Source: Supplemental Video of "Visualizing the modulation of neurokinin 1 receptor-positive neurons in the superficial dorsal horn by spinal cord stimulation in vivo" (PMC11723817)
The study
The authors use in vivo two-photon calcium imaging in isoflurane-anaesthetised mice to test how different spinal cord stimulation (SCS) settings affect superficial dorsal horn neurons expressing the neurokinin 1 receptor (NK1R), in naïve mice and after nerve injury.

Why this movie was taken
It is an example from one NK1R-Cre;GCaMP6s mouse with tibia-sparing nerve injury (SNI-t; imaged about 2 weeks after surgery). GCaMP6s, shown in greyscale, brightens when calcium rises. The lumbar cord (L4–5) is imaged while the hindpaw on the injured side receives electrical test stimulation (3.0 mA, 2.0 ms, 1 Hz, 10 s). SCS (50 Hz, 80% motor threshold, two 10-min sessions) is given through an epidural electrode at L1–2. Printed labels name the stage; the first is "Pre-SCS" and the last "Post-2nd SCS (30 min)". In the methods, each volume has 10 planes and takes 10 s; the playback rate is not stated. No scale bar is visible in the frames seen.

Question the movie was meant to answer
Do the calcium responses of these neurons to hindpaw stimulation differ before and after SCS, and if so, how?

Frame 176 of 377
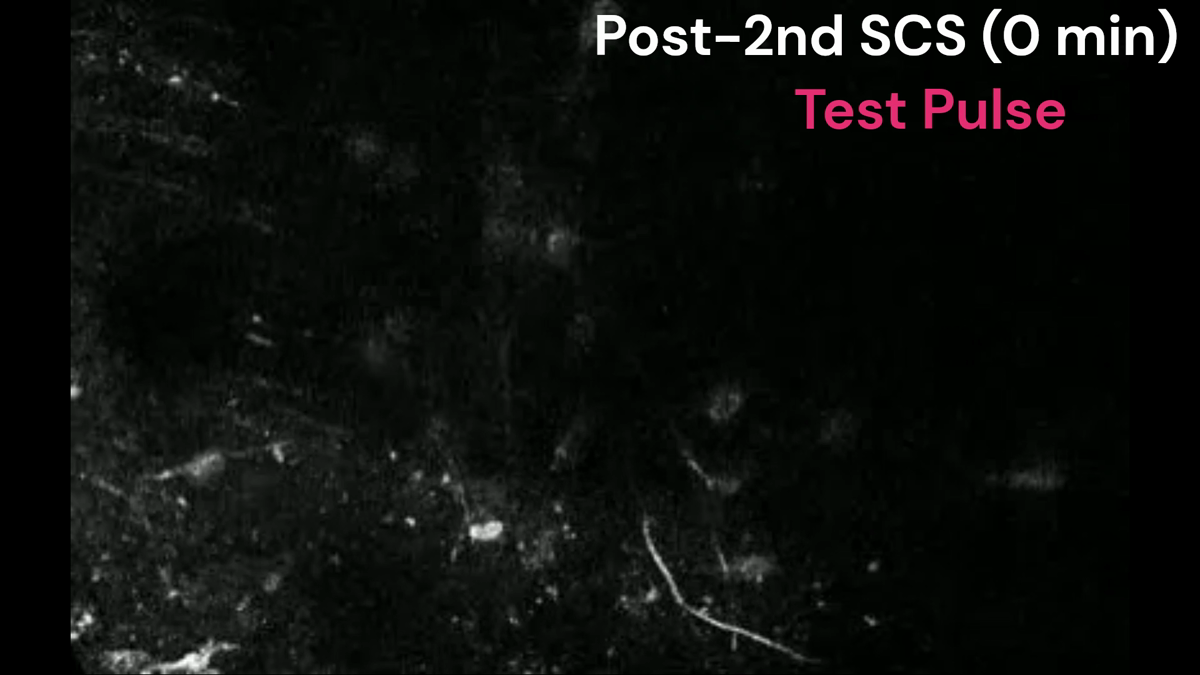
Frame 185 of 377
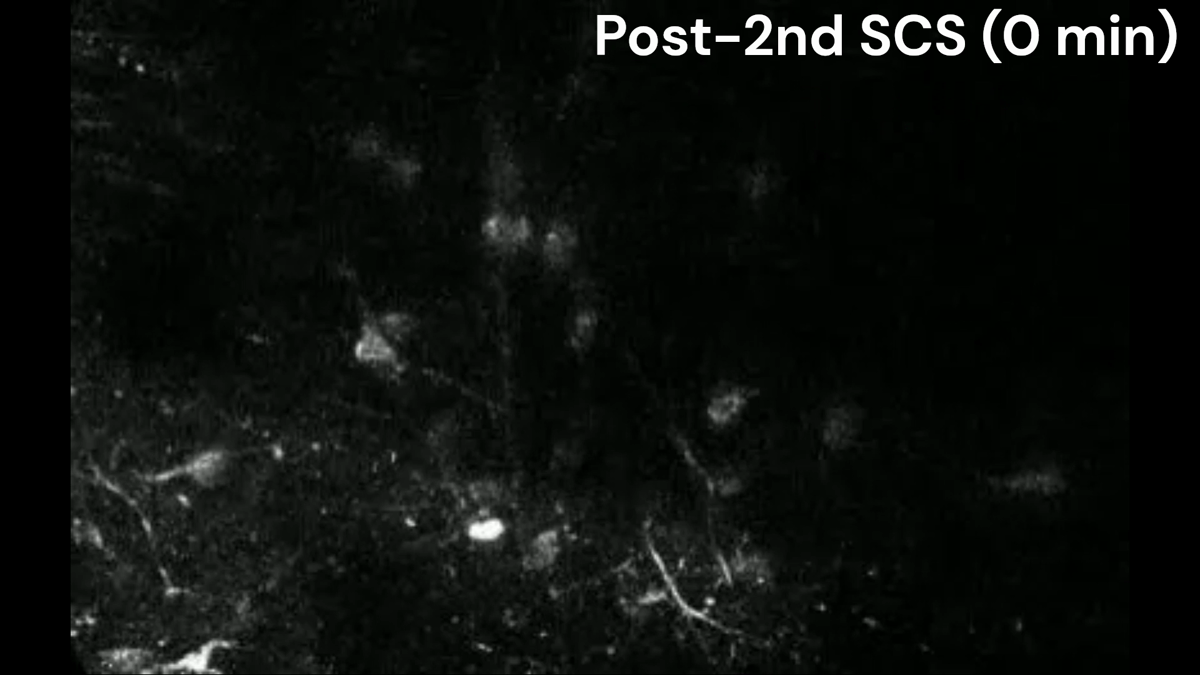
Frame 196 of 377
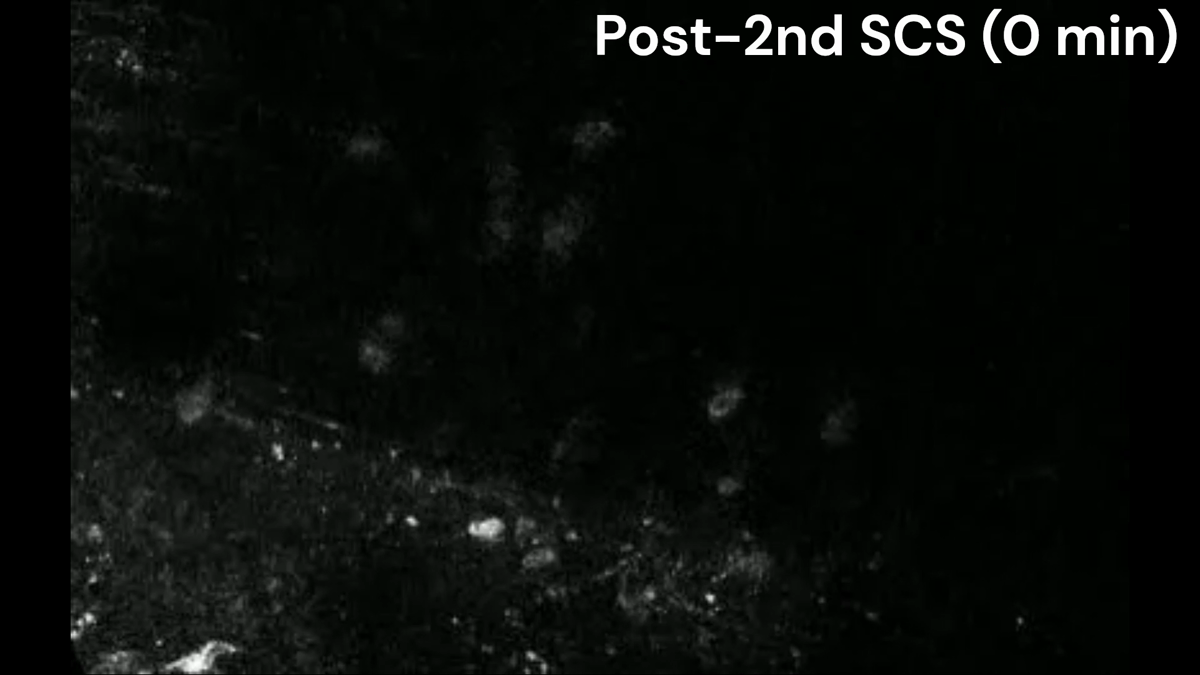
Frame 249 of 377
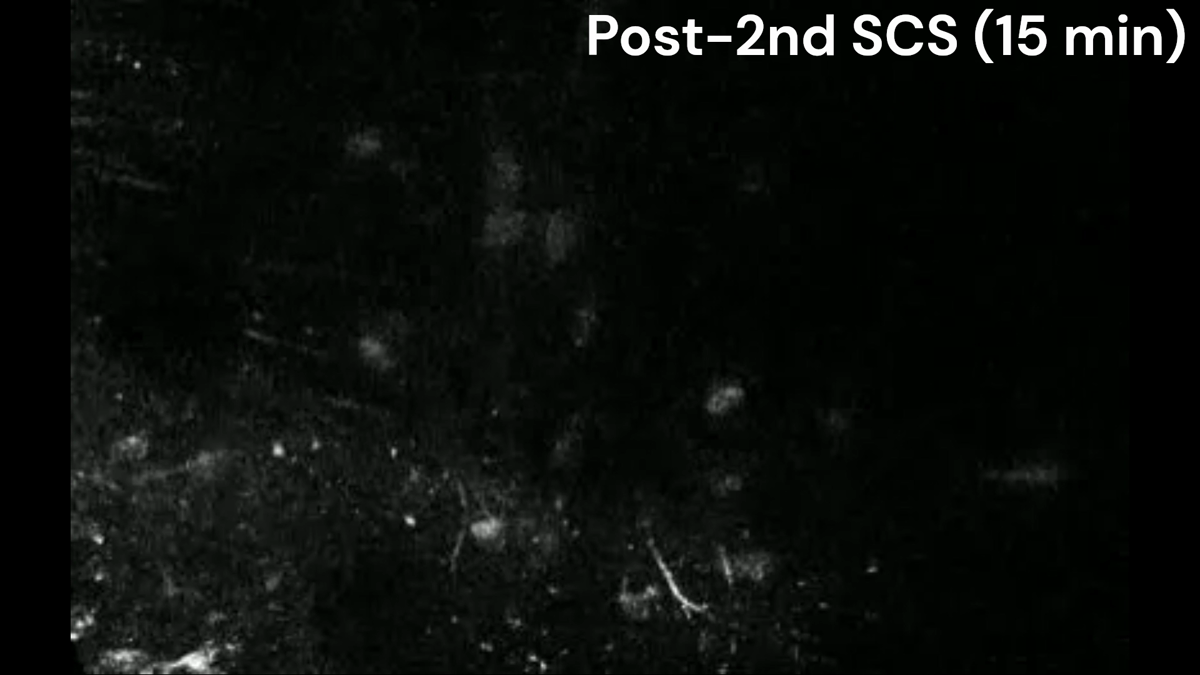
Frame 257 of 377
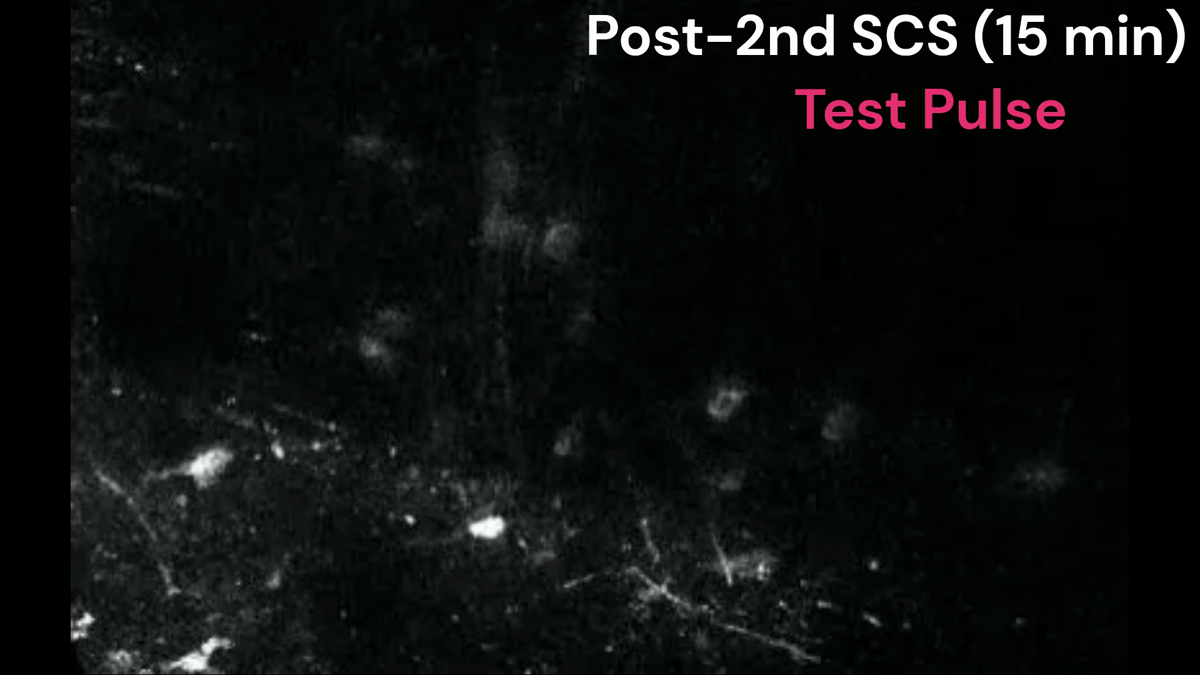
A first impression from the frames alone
Two cells change in opposite directions between matched trials with no SCS in between. The 0- and 15-min recordings share one field. The original spindle cell lights clearly at 0 min (185) but is weaker at 15 min (257, 263). The band spindle cell is moderate at 0 min and intense at 15 min. The same paw input thus gives a different distribution across cells without further stimulation. Inference: this could be redistribution of excitation and inhibition as SCS wears off, or ordinary trial variability. If it is variability, it limits how much of the pre/post-SCS difference can be assigned to SCS.

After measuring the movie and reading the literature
Two pain neurons change oppositely between repeat trials
In one mouse, between two identical paw stimulations with no spinal stimulation in between, one spinal cord neuron lost its measured response while another's grew brighter, but 13 of 16 measured cells changed in one direction or the other and each cell was read only once every 10 seconds, so this looks more like repeat-trial and sampling variability than a handover of activity, although the cause is untested.

What cannot be tested comes first. This is one mouse with one trial per time point, no sham movie and no single planes, so the cause of the change stays inferred.

The change itself is there. Just after the second SCS session the spindle-shaped neuron flares to about three times its resting brightness. Fifteen minutes later, without further SCS, it stays near rest. This survives all 27 ROI placements. The neuron in the dim band brightens from 91 to 151 grey levels above rest. That rise survives all 27 placements in dF, but in dF/F, the paper's measure, it shrinks to a median of 0.33 log2 units and can vanish. The firm part is therefore one cell's loss; the opposite half is weaker.

The field is well matched: at most 2.2 pixels of lateral shift, stable static structures and similar resting texture. The silent cell's soma is in view and well matched in the two volumes where its response is missing. Movement does occur in other volumes, so a partial axial contribution is open.

The pair is not special. Of 16 hand-placed cells, 4 rose, 9 fell and 3 barely changed; 36 of 120 pairs moved oppositely. Nine of the 13 changed cells reversed direction at 30 min, although only 4 recovered at least half of their change. Falls outnumber rises and summed response drops from 708 to 577 to 531, so a general decline may be mixed in; it is not significant (p=0.19 to 0.27). There is no net recovery as SCS wears off.

Sampling makes scatter likely. Each plane is visited once per 10 s and the stimulus lasts 10 s. Simulated timing alone gives an SD of 0.41-0.52 log2 units for sustained responses, enough for the band cell's rise. Measured scatter is larger, 1.26, or 0.93 without the two biggest falls. A sustained response cannot be silenced by timing. The lost response must have been brief and missed, or truly absent.

The source paper does not discuss this in the passages read, but Fig. 2B plots one cell falling and another rising over the same interval, and sham cells in Figs 2-4 spread widely around an unchanged mean. Its group claim was tested against sham, so the present result limits what single example cells show, not that average. Other preparations report stable repeated responses, which counts against large intrinsic variability.

I conclude: observation confirmed, with a weaker band-cell half; ordinary variability likely (about 70%); redistribution unsupported (about 8%). Fast single-plane repeats in sham mice would decide.

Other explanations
1. Continuing general decline (lasting SCS inhibition, anaesthesia, or slow loss of focus) plus scatter. About 12% as the main account. For: 9 of 16 down, 8 of 12 among the brightest; summed dF 708, 577, 531. Against: not significant; does not explain the 4 rises or the original cell's partial return (8 to 37). Could coexist with the best explanation.

2. Redistribution of excitation and inhibition as SCS wears off. About 8%. For: opposite signs after a delay. Against: 9 of 13 changed cells reverse by 30 min, no evidence of coupling between the two cells, and no net recovery. Not excluded: no sham.

3. Movement in depth (the reader's refuter). About 9% as the main cause. For: the original cell's patch degrades in vol 35, a neighbouring soma at (193,402) halves in vols 23, 24, 33 and 34, and the band cell is almost invisible at rest. Against: the original cell's soma is present and well matched in vols 33-34, and resting texture is kept. The decisive plane-by-plane test cannot be run on this movie; the puncta test was inconclusive.

4. Display gain, bleaching or saturation. About 1%. Static structures stable, cells move both ways.

Contributor only: aliasing of the 1-Hz stimulus with the 1-Hz plane scan. No dependence on image row found (rho 0.15, p=0.58), but scan axis and depth are unknown.

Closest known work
Nearest: PMC11723817 (the source, opened). Same line, stimulus and time points; Fig. 2B already plots one cell falling and one rising from 0 to 15 min, and the sham spread is plotted. Left as new: only the count in this movie field (4 up, 9 down of 16) and the point that one visit per 10 s limits single-cell comparisons. No new mechanism.

PMC8374708 (opened in passages): in vivo imaging of lamina I projection neurons; repeated thermal ramps gave a small non-significant fall in responders and no change in intensity. This is evidence against large average drift, but uses group measures, thermal stimuli and an open-pinhole single-photon microscope.

PMC9440908 (opened in passages): ex vivo dorsal horn imaging; brush responses reproducible without significant rundown. This goes against large intrinsic variability, though without anaesthesia or this stimulus.

PMC4123881 (opened in passages): in vivo two-photon; pinch responses shown as 6 individual trials with their average. No SCS.

PMC7303281 (review, opened in passages): notes microscope stability and anaesthesia as major challenges.

PMC8158340, PMC11201430: abstracts only; SCS effects differing by cell type or frequency.

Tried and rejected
- Display gain or bleaching: rejected, static structures stable.
- Lateral drift: within 2.2 px.
- Whole-recording depth shift: resting texture kept.
- ROI placement: 27 positions and sizes; the original cell's loss is robust, the band cell's rise is robust in dF only.
- Trial-wide stimulus phase shift: not found (p=0.70).
- Row aliasing: not found.
- Puncta test for axial motion: inconclusive, baseline volumes dim as much as stimulated ones.
- Unstimulated volumes as a negative control: pseudo-peak median 1.9, 95th percentile 10.4, max 19.8; a cruder version gave a 95th percentile of 16.4. The weakest cells are near these limits.
- Automatic detection (109 spots) picked mainly puncta and dendrites, so not used.
- Cell matching to pre and post-1st SCS: r about 0.3, not used.
- Could not be run: sham or same-condition repeats, plane-by-plane check.

